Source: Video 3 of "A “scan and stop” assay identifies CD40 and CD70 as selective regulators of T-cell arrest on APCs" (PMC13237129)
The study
The authors use CHO cells engineered as minimal antigen-presenting cells, carrying a chosen peptide–MHC complex with or without one co-stimulatory molecule. They film mouse T cells crawling over them and ask whether individual co-stimulatory molecules affect stopping.

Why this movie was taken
Most of the study used low-magnification epifluorescence; this is a high-resolution confocal view (60x oil objective) of the same kind of encounter. Pre-activated OT-II CD4+ mouse T cells, which recognise an ovalbumin peptide, were transduced with CD40L-mCherry (red). The CHO cells present that peptide on MHC-II and express CD40-mGFP (green), the receptor for CD40L. Three panels show the same tilted 3D volume: merge ("All"), "GFP" and "mCherry". Full z-stacks were recorded every 20 s, then de-noised and deconvolved. No clock or scale bar is visible in the frames supplied; playback interval and total duration are not stated.

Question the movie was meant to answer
Where are CD40L and CD40 in the two cells as they meet, and do their distributions or the cells' shapes change over time?

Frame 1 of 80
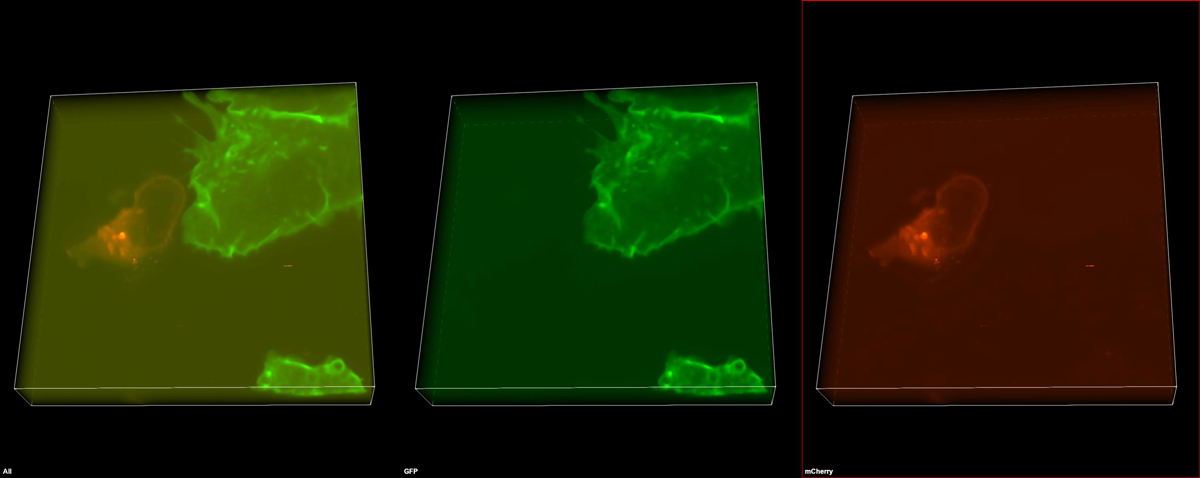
The system is a two-cell encounter: a T cell that must decide whether to stop, and a CHO cell rebuilt as a minimal antigen-presenting cell. The OT-II receptor reads ovalbumin peptide on MHC-II, while the T cell's CD40L can bind CD40 on the CHO surface. In other T cells, receptor triggering halts crawling, swings the centrosome and its vesicles toward the partner and gathers receptor-ligand pairs at a synapse. The movie asks whether CD40L and CD40 redistribute as these cells meet.

For now the T cell is polarised, and its rounded end already lies almost against the CHO margin, so first touch cannot be excluded. CD40L-mCherry is concentrated in bright clumps and puncta at the narrow end away from the CHO cell, probably vesicles and Golgi in the rear (uropod); helper T cells elsewhere store preformed CD40L in lysosome-related vesicles (PMC3283616). The rounded end shows only a thin CD40L rim, probably plasma membrane around a nucleus that excludes the label. One frame cannot establish which way it is crawling.

The CHO cell is spread flat, with CD40-mGFP along its edges, folds and thin processes and in scattered spots that may be ruffles or endosomes. One bright CD40 fold lies just inside the margin facing the T cell, but similar folds occur elsewhere on the cell and the T cell shows no matching CD40L, so it is probably a ruffle rather than a synapse.

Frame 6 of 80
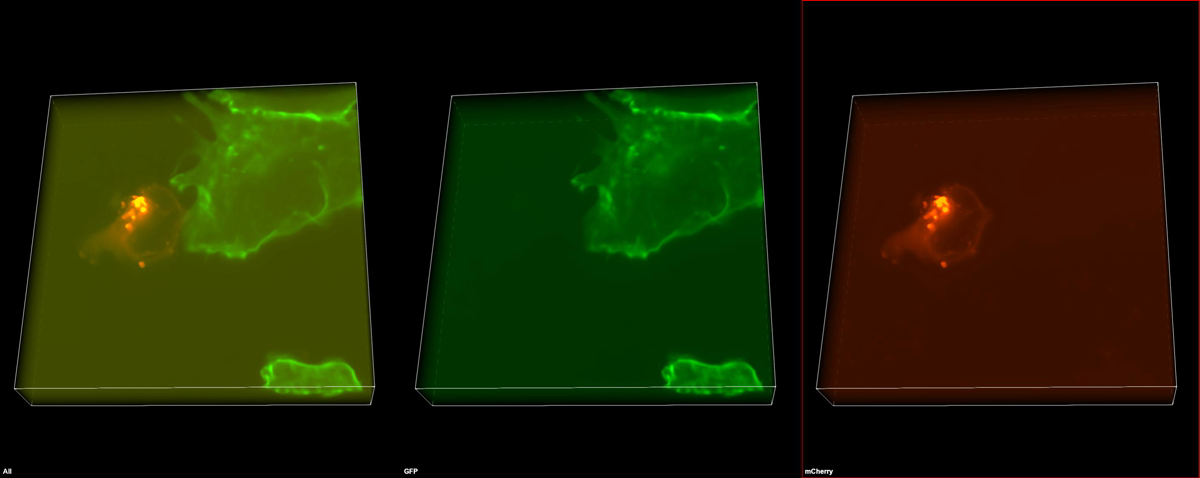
The T cell is moving its internal CD40L stores before either molecule gathers at an interface. The bright vesicle clump leaves the narrow tail and travels along one flank of the cell body, becoming brighter, until it sits beside the dark, probably nuclear, region. In about 60 s (three stack intervals at 20 s), this fits carriage with the centrosome and Golgi along microtubules; the brightening probably reflects vesicles packing together or a change in depth, as new synthesis would be slow.

The T cell body has meanwhile broadened, and its thin CD40L rim pushes out a small bulge that just overlaps the CHO margin, so touch is now likely, while the tail is drawn in a little. The CHO cell extends a CD40-bearing process toward the same flank. The CD40 fold near the bulge was there from the start and has become slightly dimmer, and CD40L is not enriched in the bulge, so the vesicle shift may be early repolarisation toward the partner or just reorganisation during crawling.

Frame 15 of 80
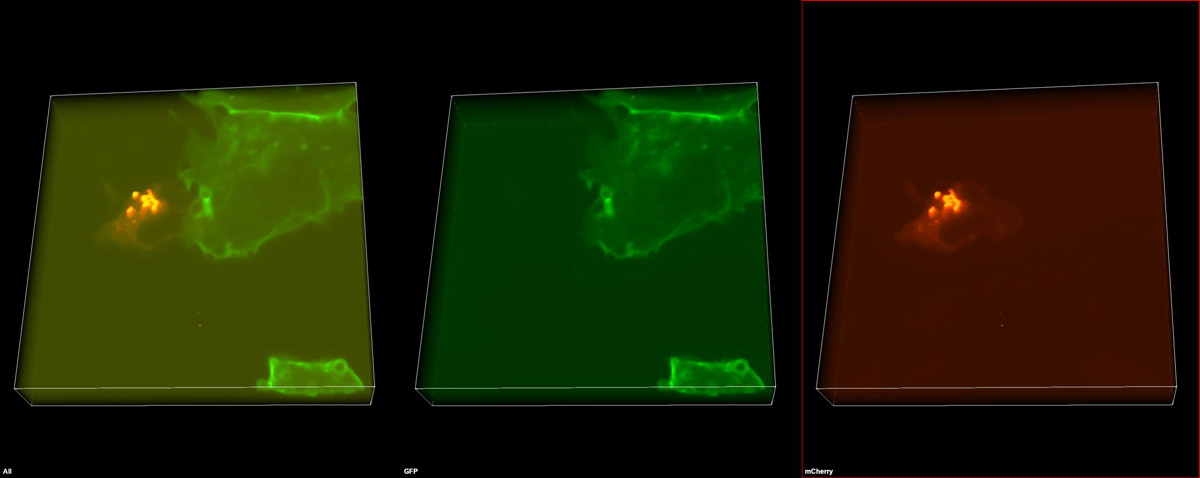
The T cell is probing the CHO cell and then pushes its front onto it, while most of its internal CD40L stays behind. A blunt protrusion first overlaps the CHO margin (frame 8) and is withdrawn within 20 to 60 s. After a pause at the margin, a second, larger lobe extends well past it through a narrow waist (frame 15), and the tail is drawn in slightly. This is probably actin-driven probing that turns into advance; the tilted projection cannot show whether the lobe lies over or under the CHO cell.

Both protrusions meet the CD40-bright fold that already lay at this part of the margin. The fold condenses to a compact spot, then lengthens and brightens to about 1.4 times its previous level as the second lobe covers it. CD40 may be gathering there by binding CD40L, but CHO membrane folded by the advancing cell would look similar. The lobe's CD40L is faint, with no patch matching the CD40 shape.

The CD40L vesicles separate into distinct bright puncta but stay on the flank and rear side of the probable nucleus. Their earlier shift has therefore not continued to the contact, which weakens the case for repolarisation so far.

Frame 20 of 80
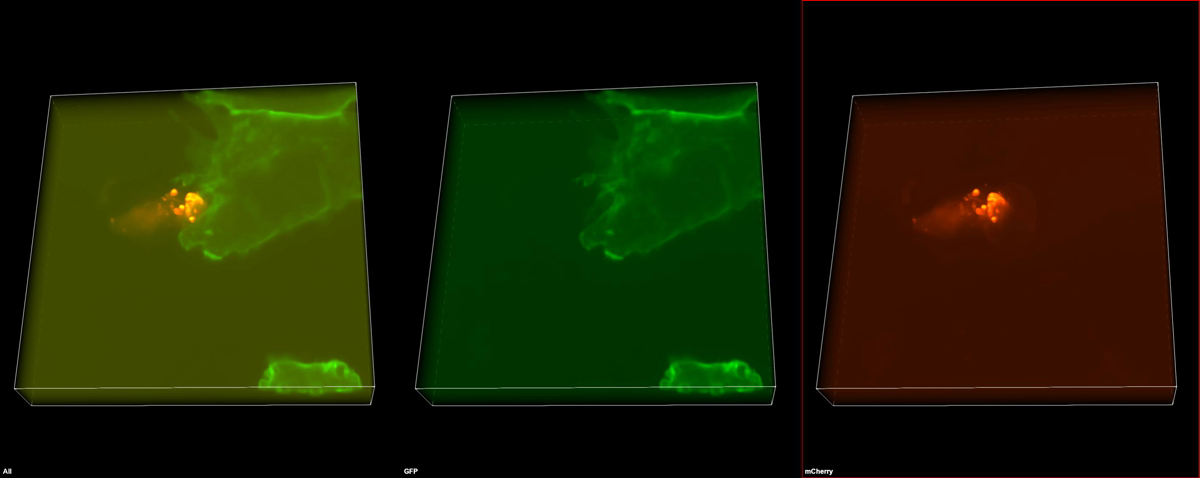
The T cell is hauling its body onto the CHO cell. Its faint front rim advances early and then nearly stops, while the CD40L vesicles keep moving to the CHO margin and the tail follows more slowly, stretching into a dim trailing process. The dark, probably nuclear, space that lay beside the vesicles is lost there, and a broad, rounded, faintly outlined region now lies ahead of them. The nucleus has therefore probably slid into the former lobe, with the vesicles following just behind it.

That order is typical of a crawling T cell, so the vesicles' approach is better explained by whole-cell advance than by centrosome docking at a synapse. The stalled front could be the start of arrest, but the interval is too short to tell.

The CD40 patch at the earlier overlap breaks up within a few frames, arguing against a stable CD40L–CD40 cluster there. A new bright CD40 spot forms at a nearby corner of the CHO margin, away from the vesicles, and is probably folded or ruffling membrane.

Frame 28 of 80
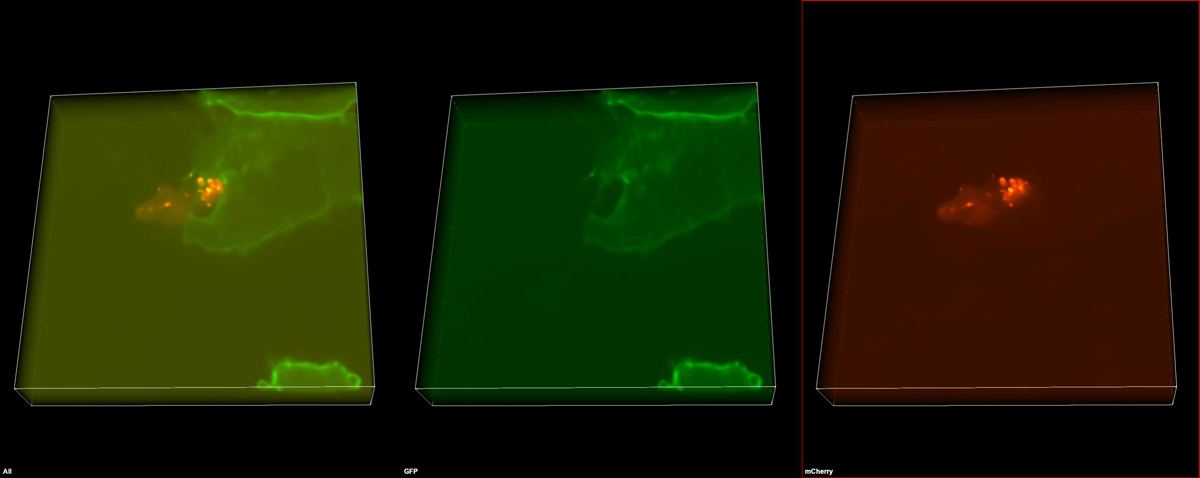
The T cell is drawing its rear forward while its front barely moves. Its faint front rim stays nearly in place and becomes harder to trace, but the tail and the main CD40L vesicle cluster keep advancing at similar, steady rates. The vesicles close on the front as the dim body behind them shortens and broadens. This could be early arrest, or just the contraction phase of crawling; continued movement of the rear means the cell has not stopped.

Some CD40L puncta remain in the rear, so the stores have not all moved to the contact.

The CHO margin is being remodelled. Streaks of CD40 there give way to an oval CD40-poor gap that widens beside and partly beneath the vesicles. The T cell has probably pushed the CHO membrane aside or into a pocket, although the CHO lamella could have opened by itself. Small CD40 spots at the gap's edge do not make a synapse-like patch. The earlier bright corner spot fades, as expected for a transient ruffle.

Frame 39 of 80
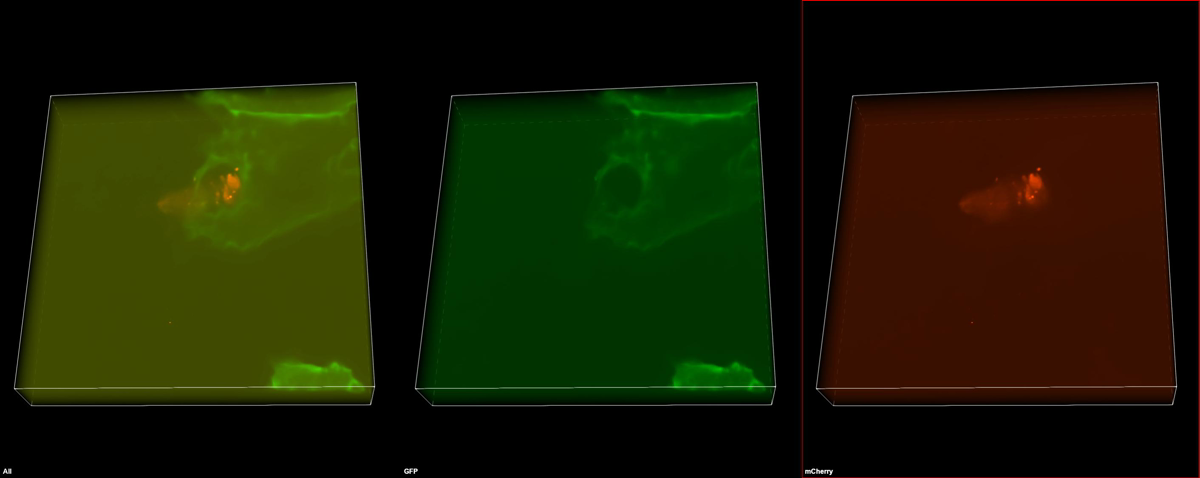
The T cell is working its front deeper into the CHO cell, which is opening a CD40-bordered space around it. The CD40-poor gap first becomes irregular and streaked. A curved CD40 band then appears ahead of the vesicles and close against the T cell's front, and by the end the gap is a larger, rounder opening, about twice its earlier area, with a nearly complete rim. It grows mainly forward, with the vesicles inside its far side and the dim body and tail still crossing its rear edge. This strengthens the case that the T cell is pushing CHO membrane aside or into a cup, rather than the lamella opening by itself.

CD40 therefore lies around the T cell's front, with none gathered opposite the CD40L cluster. The rim could be folded membrane seen edge-on or a peripheral ring of receptor; it is not evidence of CD40L binding.

The tail and vesicles keep advancing together, each by about a fifth of the cell's starting length in roughly 120 s, only slightly slower than before. The faint front gains less, so the body goes on shortening and the cell has not arrested. The rear puncta fade; the main cluster regroups, then dims, probably through changes in packing or depth.

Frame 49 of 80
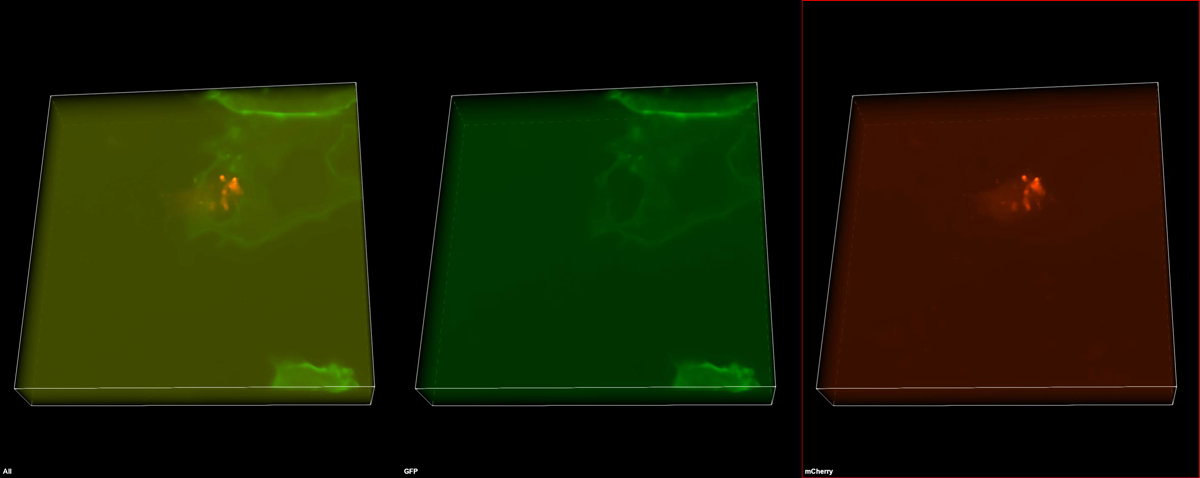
The T cell makes one more short push and then falls back. Its CD40L vesicles move forward past the far rim of the CD40-poor gap, dimming by about a third while they overlap CD40-bearing CHO membrane (frames 42 to 46), then return inside the gap and brighten again. The excursion is about a tenth of the cell's starting length each way and leaves no net progress over about 120 s. The tail still draws in, so the dim body shortens against a stalled leading region; this favours early arrest over continued crawling, though a pause would look the same. The dimming is probably a change in depth as the vesicles pass under or over the CHO sheet.

The gap shrinks to about half its area while the vesicles lie beyond it and reopens, somewhat larger, when they return. That makes it more likely that the T cell's bulk holds the gap open. Its rim is fainter, and no lasting CD40 patch faces the vesicles. A second CD40-bordered curve appears across the CHO cell, away from any visible CD40L, so CHO membrane can probably also fold by itself, unless an unlabelled T cell is there.

The CD40L stores loosen into separate puncta and short elongated clumps, some lying back along the body. These are probably vesicles or Golgi fragments being rearranged; nothing shows them reaching the surface or packing into a synapse.

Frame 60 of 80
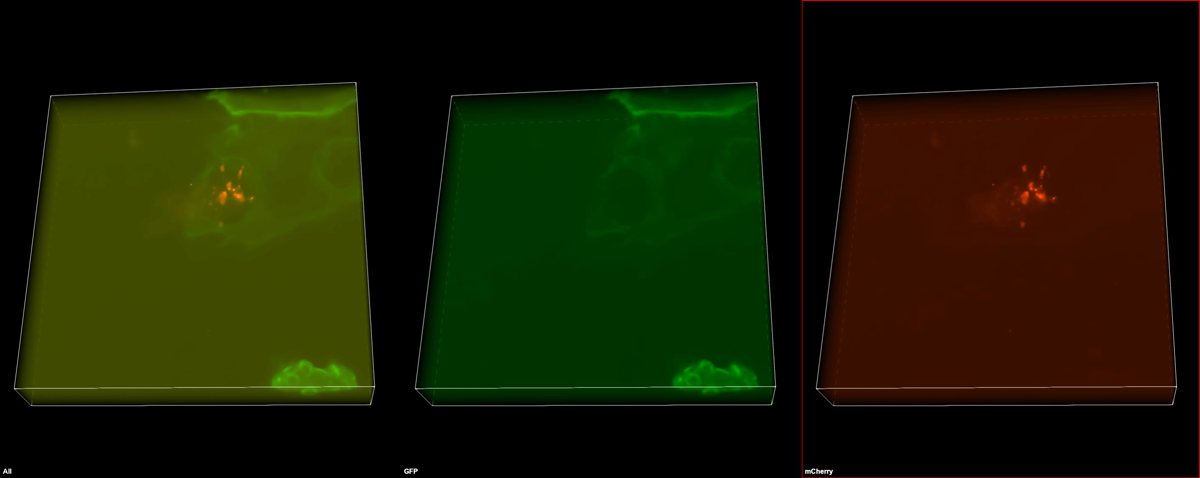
The T cell is paused over the CHO cell, and the main change is inside it: its CD40L stores are dispersing. The cluster's centre makes no net progress for a second interval of about 120 s, so the leading region has now stayed put for roughly 4 min, apart from its brief push and return. Clumps and a short curved tubule first loosen, then separate into many small puncta scattered around a central group, mostly within the CD40-poor gap. Vesicles probably spread along microtubules radiating from a centrosome near that group; Golgi fragmentation could look similar, and delivery to the surface is not shown.

The former tail side stops drawing in. From about frame 56 the dim body fades and spreads back outward beyond the CHO margin by about a tenth of the cell's starting length, with a more angular edge. The T cell may be losing its old polarity or starting a new front there, so this pause need not become a lasting arrest.

The gap becomes rounder and shifts slightly forward but is not clearly larger, and its CD40 border stays faint. With no patch opposite the dispersing CD40L, neither molecule forms a compact synaptic cluster.

A distant CHO cell gathers its CD40-bearing edge into rounded lobes, probably blebs or ruffles, without visible CD40L nearby. CHO membrane can therefore remodel independently of this T cell.

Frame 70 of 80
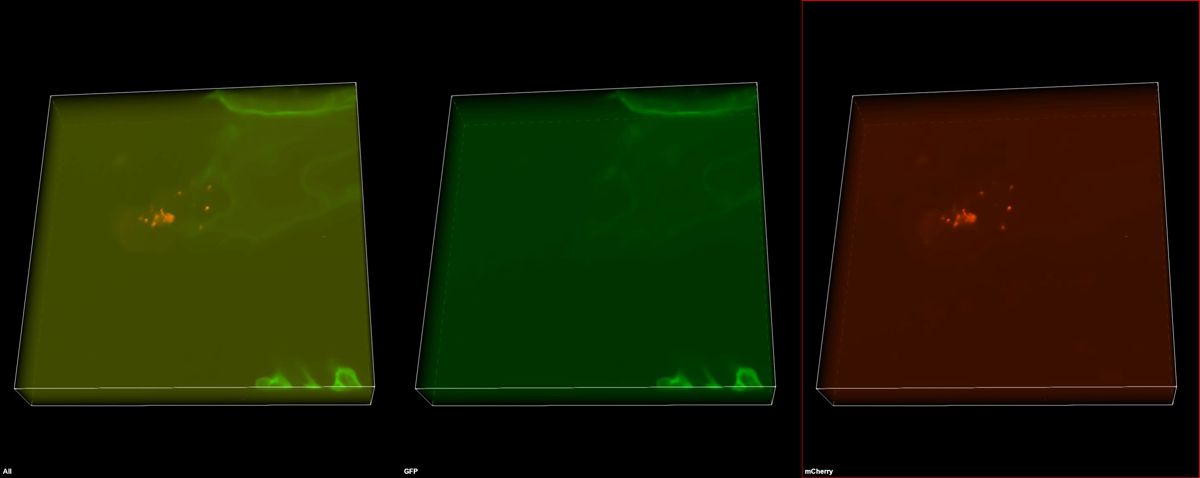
The T cell is reversing out of its contact, so the stop was temporary. The dim body on the former tail side extends away from the CHO cell first, then slows and rounds. The main CD40L cluster follows it out of the CD40-poor gap at a fairly steady pace, covering more than half of the cell's starting length in about 120 s. The cell has probably built a new front where its tail was, with the vesicles and centrosome carried along; vesicle transport alone would not explain the moving body.

The closed CD40 ring around the gap opens on the side where the cell leaves, turning the gap into a notch in the CHO margin. The far rim moves after the retreating cell while the CHO cell's nearby outer corner does not, which supports the idea that the T cell occupies and shapes this pocket.

Several CD40L puncta lag inside the gap or at its edge. They probably lie in a trailing uropod, although helper T cells elsewhere transfer CD40L to antigen-presenting B cells, largely through CD40 (PMC5638602). No CD40 cluster matches them, so transfer is unproven.

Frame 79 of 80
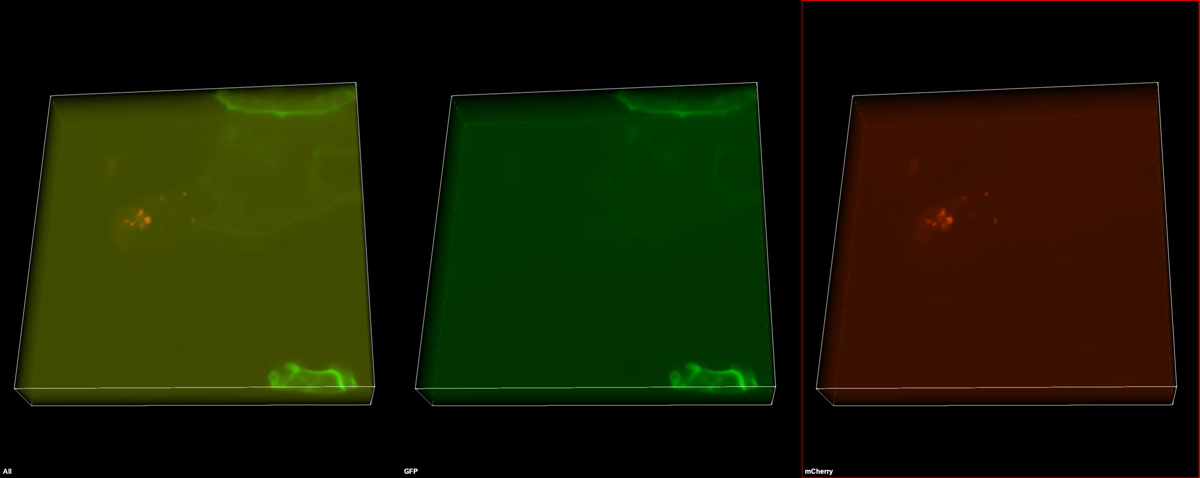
The T cell keeps withdrawing, and it is retrieving most of the CD40L it had trailed into the contact. The main vesicle cluster moves away from the CHO cell unevenly, with one brief pause, while the dim, rounded body leads and shifts less. One punctum from the gap travels quickly back toward the cluster and is no longer distinct by the end. Others fade or shift the same way, which fits a retracting uropod and weakens the case for CD40L transfer. One dim punctum stays near the CHO margin, in a tether or left behind.

The CD40-bordered gap narrows as its far rim moves after the T cell, so CHO membrane is probably relaxing into space the T cell had held open. No CD40 patch remains at the former contact, so no stable CD40L–CD40 cluster is visible as the pair separates.

The distant CHO cell rapidly pushes out rounded CD40-bearing lobes that merge into a continuous border, probably blebs, with no sustained CD40L signal nearby.

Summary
The OT-II T cell probes a CHO cell presenting its peptide, moves onto it, pauses, then leaves. Many movie frames are exact repeats; times assume that each of the 46 distinct images is one 20 s stack, giving about 15 min in all. At first (0 min) the T cell lies almost against the CHO cell, with CD40L-mCherry mostly in clumps in its narrow end, probably vesicles and Golgi. A brief protrusion touches or overlaps the CHO margin at frame 8 (~1.3 min) and is withdrawn; by frame 15 (~2.7 min) a larger lobe extends past it. The vesicles and tail then follow, as expected for crawling. By frame 39 (~7.3 min) the vesicles lie within a CD40-poor gap bordered by CD40, probably a pocket pressed into or between CHO membrane. Between about frames 39 and 60 (7.3–11.3 min) the vesicles push briefly past the rim and return, make no net progress, then scatter into puncta. By frame 70 (~13.3 min) the T cell is reversing, its former tail side leading. At frame 79 (~15 min) the main cluster lies outside the CHO margin, with a few puncta trailing behind it. The stop was therefore temporary, about 4 min by the vesicles. Whether receptor signalling caused it was not visible.

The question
The movie answers this partly. Both distributions and shapes change clearly. CD40L is mainly in internal clumps that travel with the T cell, plus a faint surface rim (frame 1); they disperse at the pause (frame 60) and regroup during withdrawal (frame 79). CD40 marks CHO edges and folds; one fold already facing the T cell brightens briefly under the first large overlap (frame 15), and CD40 then borders a CD40-poor gap (frame 39). The T cell advances, shortens and reverses. No lasting, matched CD40L–CD40 cluster appears, unlike the stable central CD40 cluster that forms in dendritic cells when CD40L is engaged (PMC13220446). Faint surface CD40L, the tilted projection and fading signal could hide a small or diffuse interface, so a synapse is not excluded. One encounter cannot show whether CD40 affects stopping.

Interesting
1. The CD40-poor gap opens around the advancing T cell, shrinks to about half when the vesicles move past its rim, reopens when they return, and becomes a closing notch as the cell withdraws. The T cell probably holds it open by pushing into the CHO cell or displacing its membrane. Confidence is moderate, because CHO membrane also remodels elsewhere. Side-view sections with a second membrane dye, and T cells with Arp2/3 or myosin inhibited, would test this.

2. CD40L puncta scatter during the pause and regroup as the cell leaves. The former tail side begins to spread outward at about the same time, so dispersal could accompany a switch of polarity, or follow signalling. Confidence is high for scattering, low for cause. Imaging centrosome, Golgi, lysosome and calcium reporters together, with null-peptide CHO cells, would separate these.

3. CD40 fades strongly across the contacted CHO cell, but the fading starts before the T cell moves onto it (about a third is lost by frame 13) and does not speed up afterwards. The distant CHO cell also fades, more slowly, before its late blebbing. Bleaching, with some thinning or focus change, is therefore likelier than CD40L-driven internalisation, which is not excluded locally. Confidence is moderate. Untouched, equally spread CHO cells, CD40L-blocking antibody and a pH-sensitive CD40 tag would test it.

